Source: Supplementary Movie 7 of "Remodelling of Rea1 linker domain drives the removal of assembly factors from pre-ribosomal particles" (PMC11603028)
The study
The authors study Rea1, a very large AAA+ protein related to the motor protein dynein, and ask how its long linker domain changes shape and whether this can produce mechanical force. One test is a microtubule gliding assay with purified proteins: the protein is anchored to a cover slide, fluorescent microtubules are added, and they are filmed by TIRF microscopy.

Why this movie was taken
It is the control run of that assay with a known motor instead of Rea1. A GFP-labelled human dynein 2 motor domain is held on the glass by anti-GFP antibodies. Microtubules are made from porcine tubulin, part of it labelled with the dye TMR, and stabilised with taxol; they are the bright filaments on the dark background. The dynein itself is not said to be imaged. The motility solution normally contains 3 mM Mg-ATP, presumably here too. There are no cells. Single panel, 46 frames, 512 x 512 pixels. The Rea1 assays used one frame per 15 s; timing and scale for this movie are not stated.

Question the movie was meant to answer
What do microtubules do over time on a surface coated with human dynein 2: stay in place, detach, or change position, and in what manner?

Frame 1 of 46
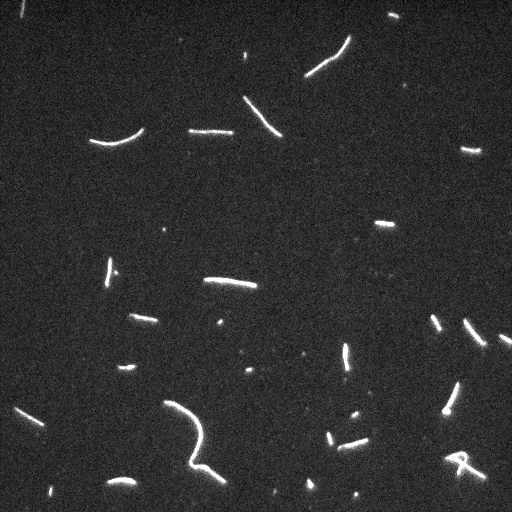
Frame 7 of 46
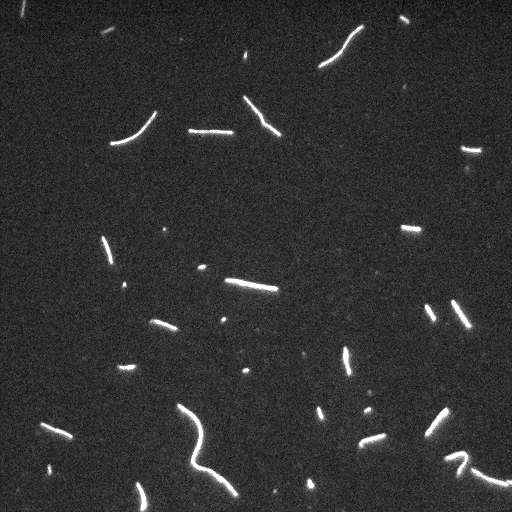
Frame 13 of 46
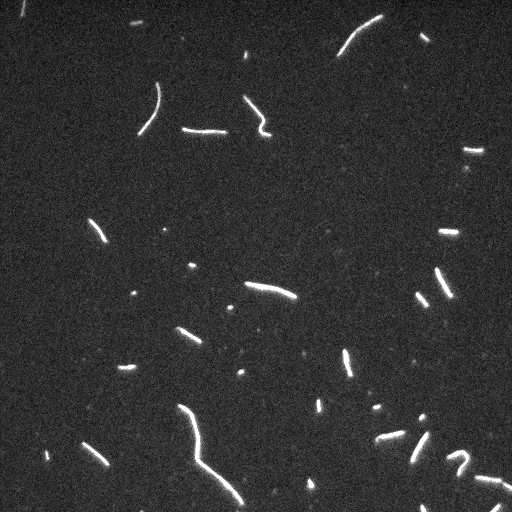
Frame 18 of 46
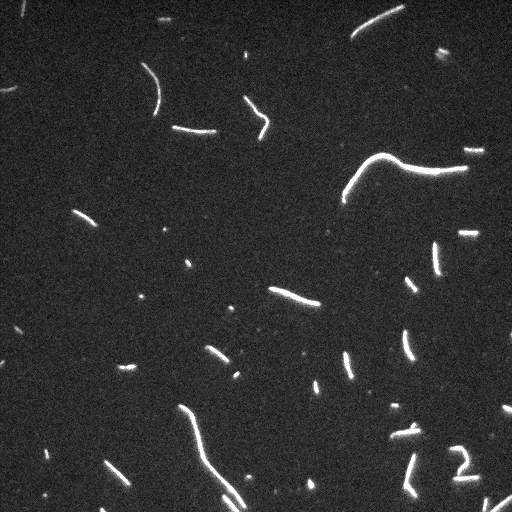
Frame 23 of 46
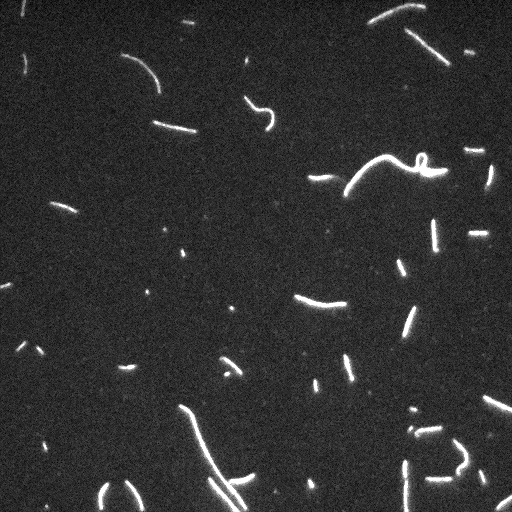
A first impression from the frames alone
A short microtubule seems to run the same tight clockwise circle repeatedly. Seen: in frame 1 a short curved microtubule lies horizontally, then turns down and leaves across the lower edge by about frame 12. Around frames 20-21 a microtubule of closely similar length enters slightly to the left, climbs, turns right through the same spot (horizontal in frames 26-28) and leaves at the same exit by about frame 34. Around frames 40-42 another enters at the same place and by frame 46 lies horizontally in the same spot. The notes miss this. Inference: one microtubule is circling with a stable radius and handedness, part of the loop being hidden below the field; the hidden intervals are roughly what its speed would need. Circling filaments are known from other gliding assays and are attributed to intrinsic filament curvature, lattice defects or motor torque. Here it would mean that tip capture is not always random. Alternatively, different filaments were steered by the same surface feature. A separate glider also left nearby around frames 25-27 and could be the third visitor.

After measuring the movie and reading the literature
One short microtubule seems to circle repeatedly
On glass coated with human dynein 2, what is very probably one short bent microtubule runs round the same small circle for just under two laps, part of it out of view, while most of its neighbours glide along straighter paths; why it turns is not tested.

The whole loop was never filmed and the cause was not tested. What is seen is one short, bright, bent microtubule shape at the lower edge of the field, in 3 of 3 passes, always turning clockwise on screen along nearly the same arc.

Body paths fit circles of radius 22.3, 22.2 and 21.9 px; other estimators give 18-23 px. The passes agree in length (28.3, 27.7, 27.5 px) and within 8% in brightness, and the front half is 1.18-1.20 times brighter than the back. Profiles of B and C differ from A by 3.0% and 4.5%, closer than any of 35 other fragments. A control tempers this: of 13 other moving tracks compared with themselves only 4 match below 4.5%, while 2.6% of 156 different pairs do. The profile supports identity without proving it.

Headings recur after about 26 and then 20 frames. The first return fits the speed seen; the second needs a hidden stretch about 30% slower than the visible part, or a larger loop (arithmetic). Together I put one returning filament, at just under two laps, at about 90%. The proposed third visitor is a different, longer, dimmer filament.

Most neighbours behave otherwise: 28 of 33 clean glider fragments turn less than 1.2 deg/px, against 2.86 in pass A, and the set splits 17 clockwise to 16 counterclockwise. That speaks against a handed motor torque, as does the small circle: reported axonemal dynein circles have radius about 235 um against roughly 3-4 um here if Fig. 5d's scale applies. The radius stayed in range while speed rose about 60%. One other glider crossed the circle without following it, though it bent the same way near the exit. I favour a bend carried by the filament (about 60%) over local surface steering (about 25%). The filament was never seen elsewhere, so the two cannot be separated, and lattice, defect or bundle cannot be told apart.

The source paper uses the movie only as a positive control; text, Fig. 5 and the readable supplements do not mention circling. Persistent arcs and small rings of gliding microtubules are already known; the nearest opened paper discusses them on kinesin with two proposed causes. What is left is one further example, on human dynein 2. It has no test in Movies 3-5. The wider claim that tip capture is not random does not follow.

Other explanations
1. Different filaments arriving in turn: about 10%. Against: only 2 other of 65 fragments match length and total intensity, and both are brighter behind (0.83, 0.92); 12 new bottom-edge contacts in 46 frames, exits included, yet the two entries lie at x=102 and 103. For: loop partly unseen, slow second return, 2.6% of different pairs match as well as C does.

2. Surface feature or motor patch: about 25%. Against: 1 of 1 other glider crossing the circle does not follow it; the path shifts by a few px. For: that glider also bends clockwise near the same exit (heading 43 to 66 deg), and all 3 passes are in one place.

3. Handed motor torque as main cause: about 5%. Against: 17 clockwise v 16 counterclockwise of 33 fragments, one smooth glider turning 203 deg the other way; reported axonemal-dynein circles have radius about 235 um against roughly 3-4 um here if Fig. 5d's scale applies (scale of this movie not stated).

4. Pinned or spiralling filament: under 2%. The tail runs along the same circle as the lead.

5. Artefact: under 1%. No repeated frames, drift at most about 1.5 px, neighbours differ between passes.

Probabilities for 2-5 and the built-in bend concern cause; rival 1 concerns identity. The remaining few per cent of cause is unknown.

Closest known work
Nearest: PMC5175155 (opened). It states that gliding microtubules travelling in arcs or forming several-micron rings that last and then straighten were already known (its refs 33-34), cites Ziebert et al. 2015 'Why microtubules run in circles' for a lattice cause, and proposes curved protofilament bundles at the leading end. Same: small persistent ring of a taxol microtubule. Different: kinesin-1; its bundles are about half as bright, whereas here the front is brighter. Left as new: only the example on human dynein 2, with repeated passes measured.

PMC9537190 (opened): dynein-driven circular gliding, but axonemal, one-handed and radius about 235 um; it cites Kikushima and Kamiya 2008.
PMC11483626 (opened): looped microtubules on dynein, but end-clamped.
PMC10505170 (opened): lattice-segmented microtubules take sinuous paths on kinesin.
PMC9719553 (opened): curvature and breaking.
PMC4569553, PMC4137274, PMC8866476, PMC12056559: search hits only. Ziebert 2015, Liu/Tuzel/Ross 2011 and Kikushima 2008 not read. The search covers open PMC abstracts only.

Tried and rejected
Frames 25-27 glider as third visitor: rejected. Frame-timing change as the A-to-B speed-up: field median rises only from 3.15 to about 4 px/frame and single filaments change unevenly. Bleaching check: failed, passing filaments entered the windows. Circle fits to single thick masks: too noisy. Profile as a unique fingerprint: withdrawn after the positive control (4 of 13 same-filament pairs below 4.5%). Illumination as sole cause of the bright front: disfavoured, since the front is bright in A heading down-right and in C heading up-right, but not excluded in part; other tracks reach 1.12 early on. Body = path radius as evidence for a built-in bend: withdrawn, as tip-following gives it too. Non-random tip capture: does not follow.

